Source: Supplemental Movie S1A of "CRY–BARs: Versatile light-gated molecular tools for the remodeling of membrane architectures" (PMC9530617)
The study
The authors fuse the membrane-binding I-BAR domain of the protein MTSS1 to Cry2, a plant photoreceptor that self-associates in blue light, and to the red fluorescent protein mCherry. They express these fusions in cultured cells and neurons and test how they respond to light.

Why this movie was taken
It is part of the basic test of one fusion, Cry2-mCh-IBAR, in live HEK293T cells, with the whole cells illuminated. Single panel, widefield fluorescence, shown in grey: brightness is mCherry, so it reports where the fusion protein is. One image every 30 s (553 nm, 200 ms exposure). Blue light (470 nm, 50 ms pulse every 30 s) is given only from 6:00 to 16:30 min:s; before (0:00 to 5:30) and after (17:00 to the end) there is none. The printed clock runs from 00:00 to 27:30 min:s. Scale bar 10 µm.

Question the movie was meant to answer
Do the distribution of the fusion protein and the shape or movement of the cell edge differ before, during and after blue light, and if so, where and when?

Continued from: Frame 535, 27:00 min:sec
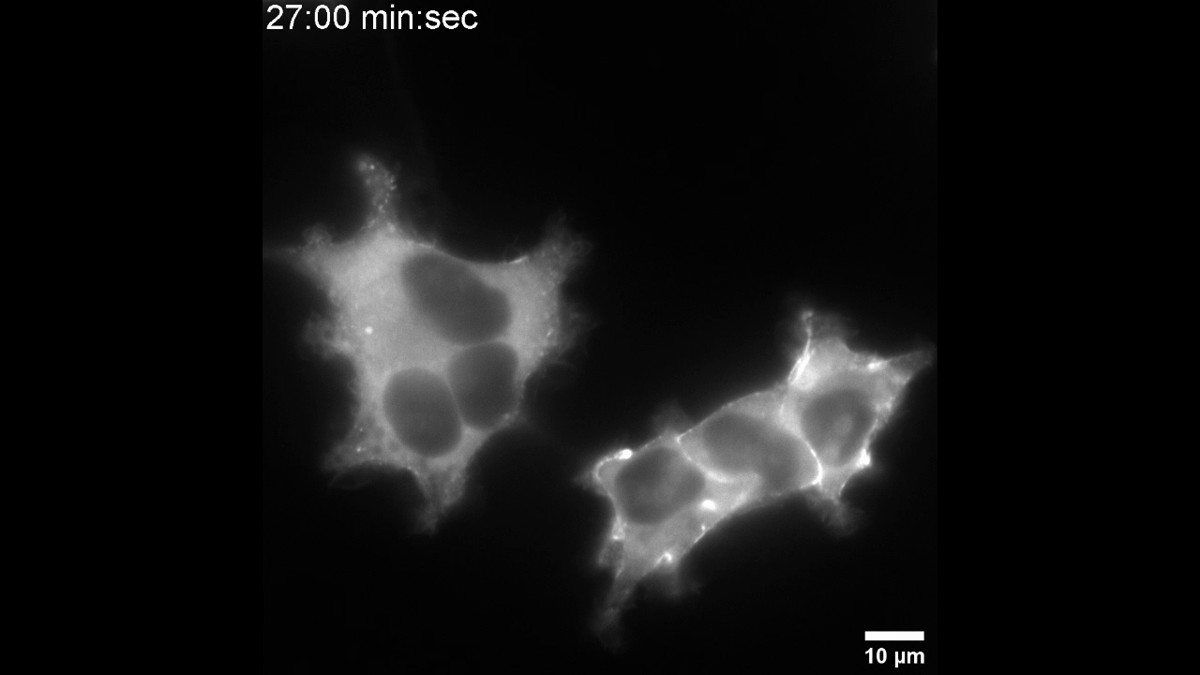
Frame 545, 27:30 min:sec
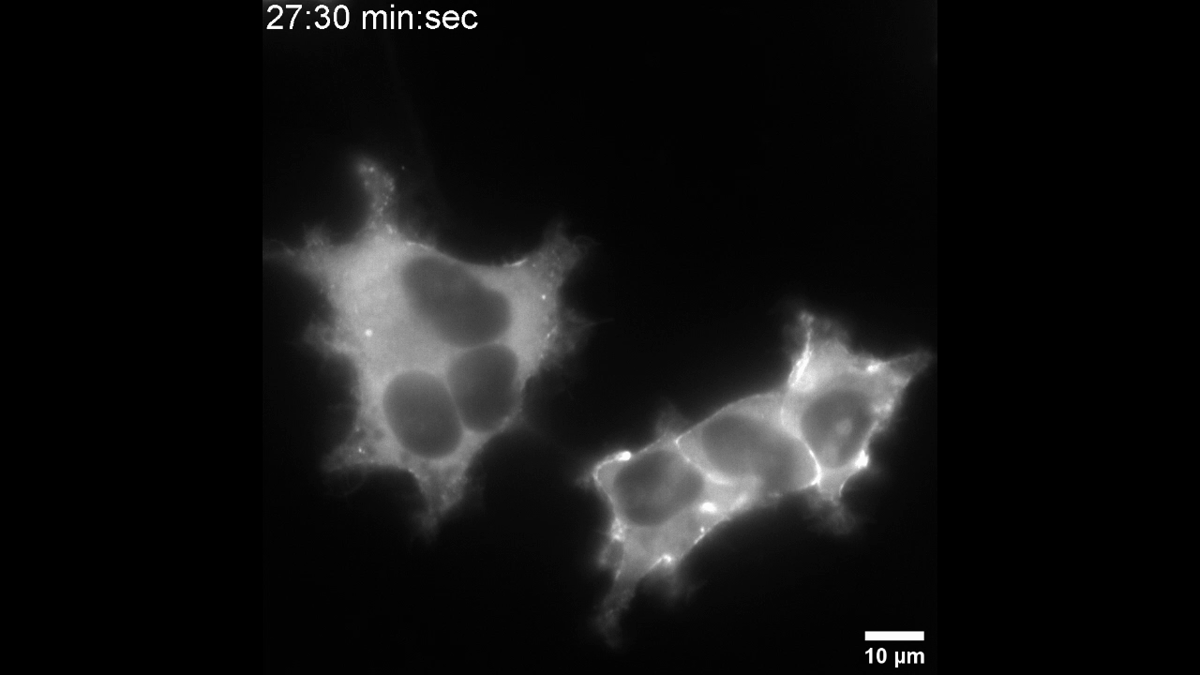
In the last half minute, the cells stay in their recovering state: they shuffle their fringes, and the fusion's distribution barely changes. The veils at the top and lower right of the right-hand group and along the left-hand mass's flank shift slightly, with a hair-like process at that flank a little more distinct, so the edges are still turning over. A spot inside the right nucleus sharpens together with the upper part of the neighbouring contact, so the clearer contact probably reflects focus rather than new recruitment.

Eleven minutes after the last pulse, the contact between the middle and right cells and several folds in the right-hand group still hold fusion, while the left-hand mass has little left along its edges. The sequence fits partial recruitment of I-BAR by Cry2 clustering that reverses on free edges, with protrusion damped in light and only partly restored, since the cells have not re-spread. In the paper's side-by-side Movie S4, a fusion with an added WH2 domain stays cytosolic under blue light, so light and Cry2 alone do not produce the redistribution. That construct also carries the I-BAR, though, so assigning the damping to the I-BAR itself would still need a Cry2-mCherry control.

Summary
In Cry2-mCh-IBAR, blue light makes Cry2 self-associate, which should gather I-BAR domains into multivalent clusters that bind the inner plasma membrane more tightly. In the dark (0:00–5:30), these HEK293T cells hold most of the fusion in the cytosol, with some on spikes and folds, and their corners extend and retract in balance, as spikes and as thin fans. Within about a minute of the first pulse at 6:00, a cell–cell contact brightens and beads appear on free edges. On the left-hand mass the bead contrast is half risen by 8:30 and level by about 10:30, while contacts brighten until about 16:00. Edge advance drops more than retraction, so by 10:00 the bristly corners are blunt and bead-lined and the cells have lost 6–9% of their footprint. By 16:30 outlines are nearly still, with a large cytosolic pool, although faint veils already move at the left-hand mass's flank (from about 11:00) and lower tip (from about 14:00). After light ends, the mass's beads lose half their added contrast in about 3 minutes and over four-fifths by 27:00. Veils widen from about 20:00, but the cells do not re-spread. Clusters may weaken the membrane–actin coupling that sustains protrusions; the I-BAR of the related IRSp53 can uncouple the two (PMC2682576). Actin isn't labelled here. In the paper's Movie S5, actin spikes shorten while actin stays in the collapsed rim beside I-BAR patches, which fits this but doesn't prove it.

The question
Largely answered for distribution, partly for the edge. Before light, the fusion is mainly cytosolic and the corners are active. During light, contact signal and beads appear from 6:00–7:00, and protrusions shrink mostly by 10:00, mainly at corners; edge turnover falls to about a third of its dark rate by 11:00–16:30. Afterwards, beads fade over 17:00–24:00, most clearly on the left-hand mass, and edge turnover recovers to about half its dark rate without regaining area. The lower part of the contact between the middle and right cells, and some folds, stay bright to 27:30. In Movie S4 a WH2-bearing fusion stays cytosolic in blue light, so illumination alone does not explain the redistribution. Focus steps at light onset, dark retractions, few cells and no Cry2-mCherry control leave the I-BAR domain's own role in the retraction unproven.

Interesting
1. Release differs from place to place. Eleven minutes after light, free edges of the left-hand mass are nearly clear, the contact between the left and middle cells of the group has lost about half its contrast, and the lower contact between the middle and right cells has lost none. Large Cry2 clusters can outlast small ones in the dark (PMC5601944), paired membranes may retain I-BAR, or contracting cells may simply turn that contact edge-on. Fairly sure of the difference, unsure of the cause. Test: co-image a membrane dye, take a ratio, and photobleach contacts and free edges.

2. Ruffling and spreading separate. Faint veils start while light is still on and grow afterwards, yet the footprint lost in the first minutes of light is not regained by 27:30. The cells may lack time, new adhesions, or the dense spikes seen in the dark. Fairly sure of both facts, since veils are dim and area was stable across two intensity cut-offs. Test: image Lifeact and paxillin through a longer recovery, with dark-only controls.

3. No line of fusion appears between the three nuclei of the left-hand mass, even in light, although contacts in the right-hand group become obvious. This favours one multinucleate cell over several. Moderately sure, since an out-of-focus or oblique border could be missed. Test: confocal stacks with a membrane marker, or photobleaching to see whether the cytosol is shared.

